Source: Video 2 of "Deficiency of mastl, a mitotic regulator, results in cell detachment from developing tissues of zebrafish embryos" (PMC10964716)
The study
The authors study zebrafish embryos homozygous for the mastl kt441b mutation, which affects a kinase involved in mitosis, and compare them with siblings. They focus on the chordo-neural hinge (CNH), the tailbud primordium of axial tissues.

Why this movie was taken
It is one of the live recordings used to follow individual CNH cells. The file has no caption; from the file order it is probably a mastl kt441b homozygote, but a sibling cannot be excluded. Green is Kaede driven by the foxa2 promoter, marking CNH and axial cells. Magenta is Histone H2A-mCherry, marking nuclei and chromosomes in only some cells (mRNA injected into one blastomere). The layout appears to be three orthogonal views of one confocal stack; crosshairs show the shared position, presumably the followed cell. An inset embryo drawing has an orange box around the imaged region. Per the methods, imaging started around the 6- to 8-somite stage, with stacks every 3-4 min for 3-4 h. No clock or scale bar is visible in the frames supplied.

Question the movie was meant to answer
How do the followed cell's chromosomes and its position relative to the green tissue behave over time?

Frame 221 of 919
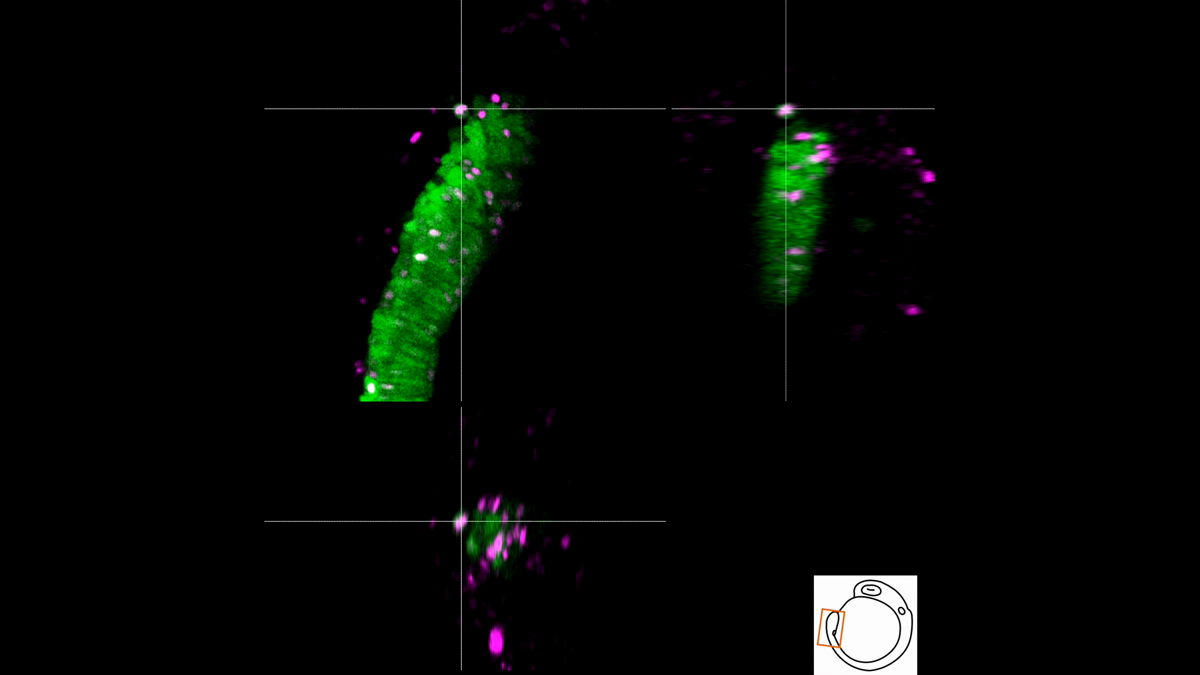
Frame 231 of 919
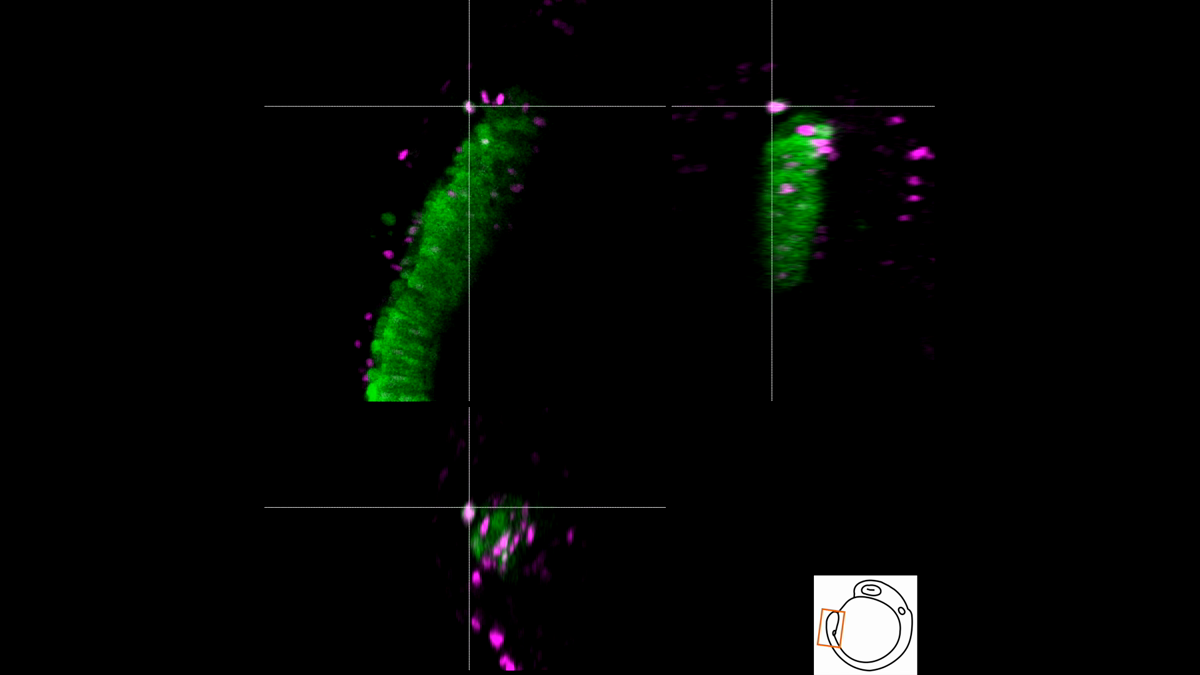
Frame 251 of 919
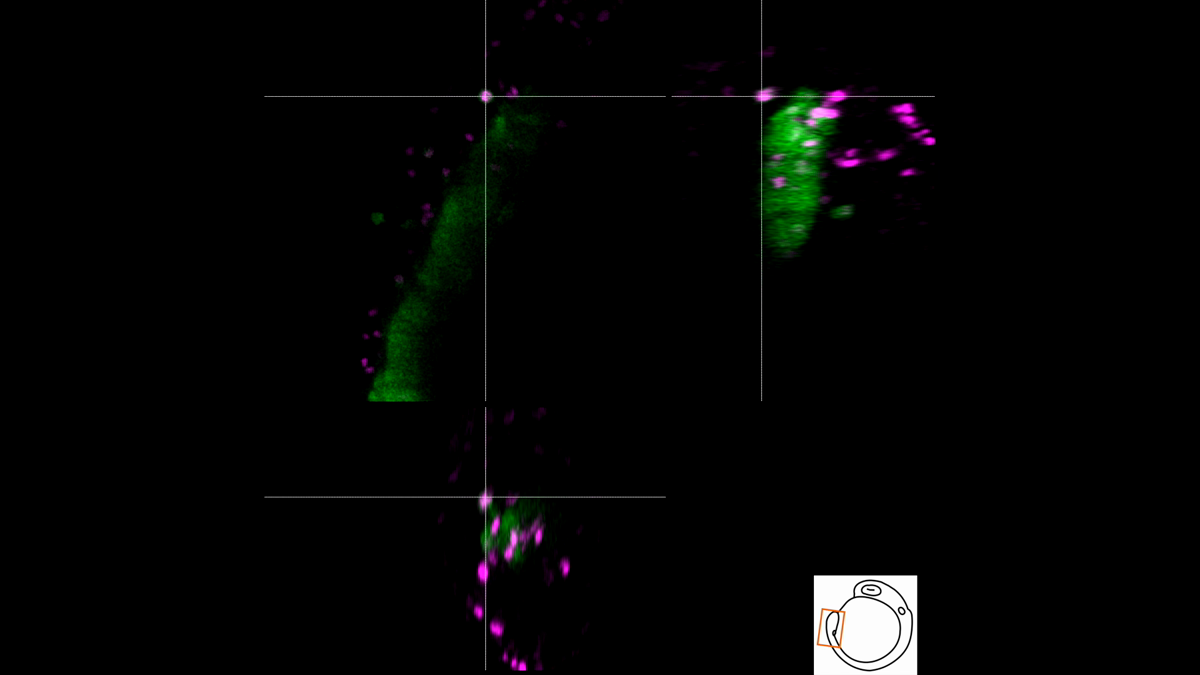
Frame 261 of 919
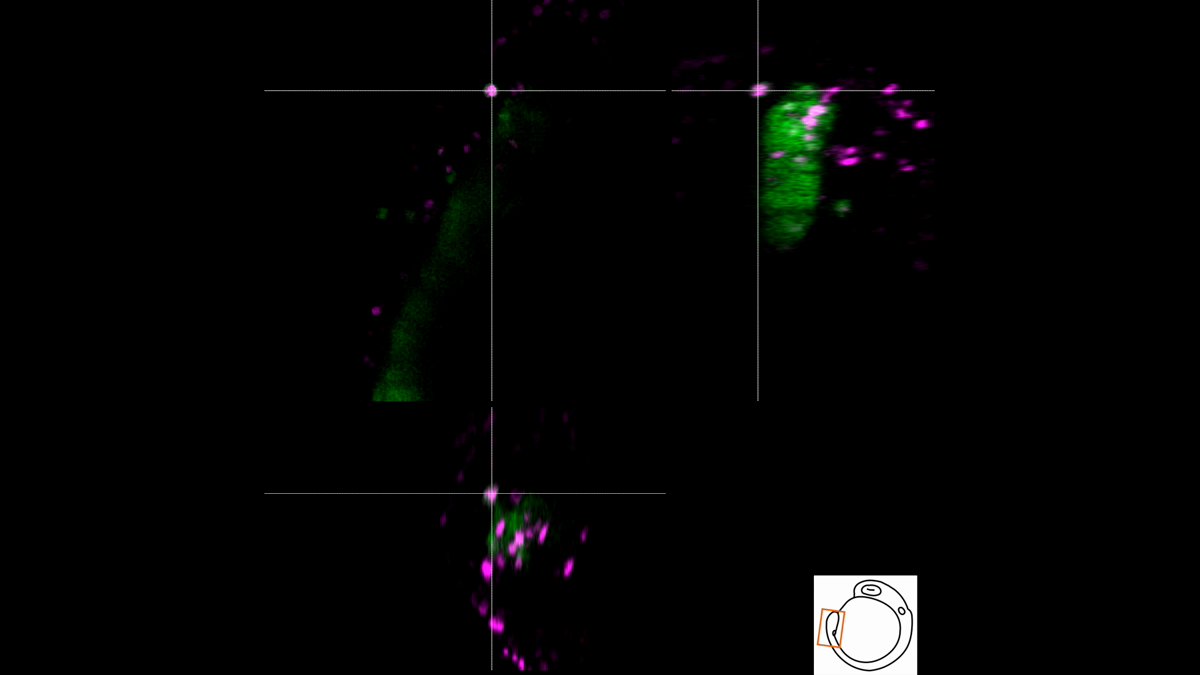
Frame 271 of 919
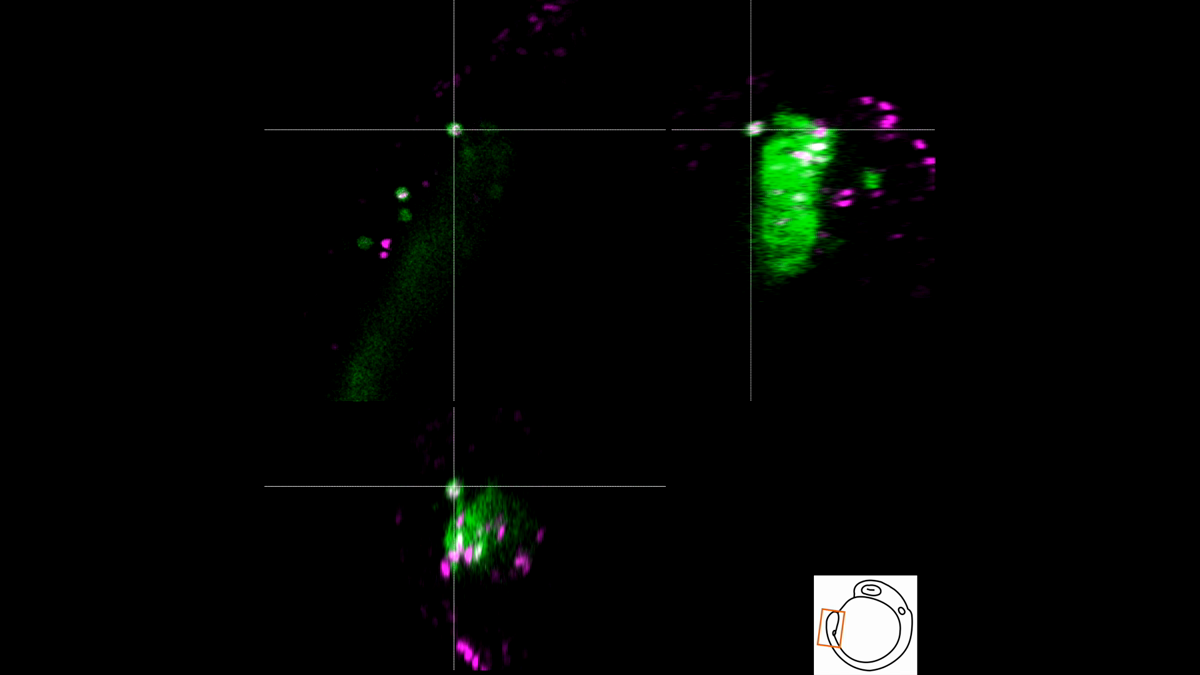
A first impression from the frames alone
A CNH cell leaves the axial rod, spends a long period outside it, then rejoins. Frames: the H2A-mCherry nucleus, with a Kaede rim, lies outside the rod from about 221. A dark gap is clear in side view and cross-section at 301-391. Contact resumes around 443-471, and the nucleus lies inside Kaede-positive tissue by 751-885. Inference: exit from the axis does not commit the cell, and it can be recovered by adhesion, a tether or tissue remodelling. A simple delamination or death model predicts one-way loss. A tracking switch where it meets a deeper neighbour (about 651-751) is the main weakness.

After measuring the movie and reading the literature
Stray embryo cell rejoins its tissue: already published
In a fish embryo with faulty cell division, one cell thrown out of the tail's midline tissue stays outside for over an hour and then goes back in, which the paper's own figure legend and supplementary tally already report.

A tailbud cell that leaves its tissue during a botched division appears to come back. That is what the first reader saw. It holds for one followed cell, and the authors already report it.

Two tests could not be run: no membrane label shows whether the whole cell left, and the raw stack is not available for blind retracking. One measurement also goes against certainty: at 705 to 715 the nucleus moves 12.4 px relative to the field, with two other nuclei 12-15 px away. The crosshair moved only about 4 px, so I think neighbours pulled the centroid, but I lower my confidence in identity to about 80%.

The movie holds 92 time points, ten frames each. Its length and images match Figure 5C, which gives 3.5 minutes per point and a mastl homozygote. In three-plane crops the nucleus is in the green rod until about frame 175 and outside from about 221. A dark gap is visible in side view and cross-section at 325-395, contact returns at about 425-455, and green surrounds the nucleus in every plane from about 705-725. The measured distance goes from about -20 px to +24 to +29 px and back to about -15 px; at 225-320 the two views disagree and were not used. The sister in Video 3 leaves and never re-enters by the same measure. None of the five other movies shows a clear return, four of them judged by eye only.

A switch of nuclei is not visible where a deeper neighbour touches the cell at 655-695, and the recentring at 721 is whole-field, leaving a 0.6 px residual.

How it returns is untested. First contact coincides with a local green outgrowth while the nucleus is almost still, but the edge measure is noisy and the outgrowth could be another loose cell. The sister's distance also shrinks, from about 80 to about 20 px, so general tissue movement may do part of the work.

The paper states in the Figure 5C legend that this daughter 'returned to the CNH'. Supplementary Figure 3 counts entry for 8 of 21 daughters: three after observed detachment, three already-detached mitotic cells (two still condensed) and two interphase cells that later died. Nearest other work is MDCK cells that escape confinement to divide and then return. Only the ambiguous outgrowth was not found in the parts read. I score this low: confirmed, and already in the source paper.

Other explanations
1) Tracking switch (~12%). For: a neighbour in contact at 655-695; 12.4 px residual at 705->715 with nuclei 12-15 px away. Against: crosshair stays on the bright resolved nucleus, depth steps <=5.5 px, recentring at 721 explained by field shift (0.6 px residual).
2) Cell body never left, or a dim tether (~10%). Against: no bridge visible at 325-385 with gamma lift. For: no membrane label, display clipping. Not testable.
3) Tissue movement over a largely passive cell (~35% as main cause of first contact; compatible with a real return). For: nucleus nearly still at 365-435 while the local edge approaches, and the sister is also approached. Against as sole cause: the nucleus later goes 726 -> 778 in depth against 761 -> 784 for the reference edge.
4) Axial blur (~6%): late frames are green around it in XY too; sister stays outside by the same measure.
5) One-way loss or death: contradicted for this cell if identity holds; true for others in the tally.

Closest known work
PMC10964716 (opened): same cell and movie, return stated and counted; no mechanism. PMC4696517 (passages opened): MDCK mitotic cells escape tight confinement and both daughters return; escape and reintegration called a basic property of epithelial cells. Same: mitosis-linked exit and return. Differs: in vitro micropillars, unperturbed mitosis. What is left as new: only the local green outgrowth before contact in one cell, which is ambiguous. Other searches were seen as titles and openings only and gave nothing closer.

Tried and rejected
Tracking switch: not seen in zoomed red crops, depth steps or field-corrected steps at the 631 and 721 recentrings, but 705->715 is left open. Depth-blur illusion: sister in Video 3 stays outside by the same measure. Drift in depth: reference edge 761-765 through 365-435. Automatic distance at 225-320 rejected as unreliable. Field-shift correlation fell to 0.45 at 275, so that step is weakly tested. A first version of the field-shift test failed on a software error.

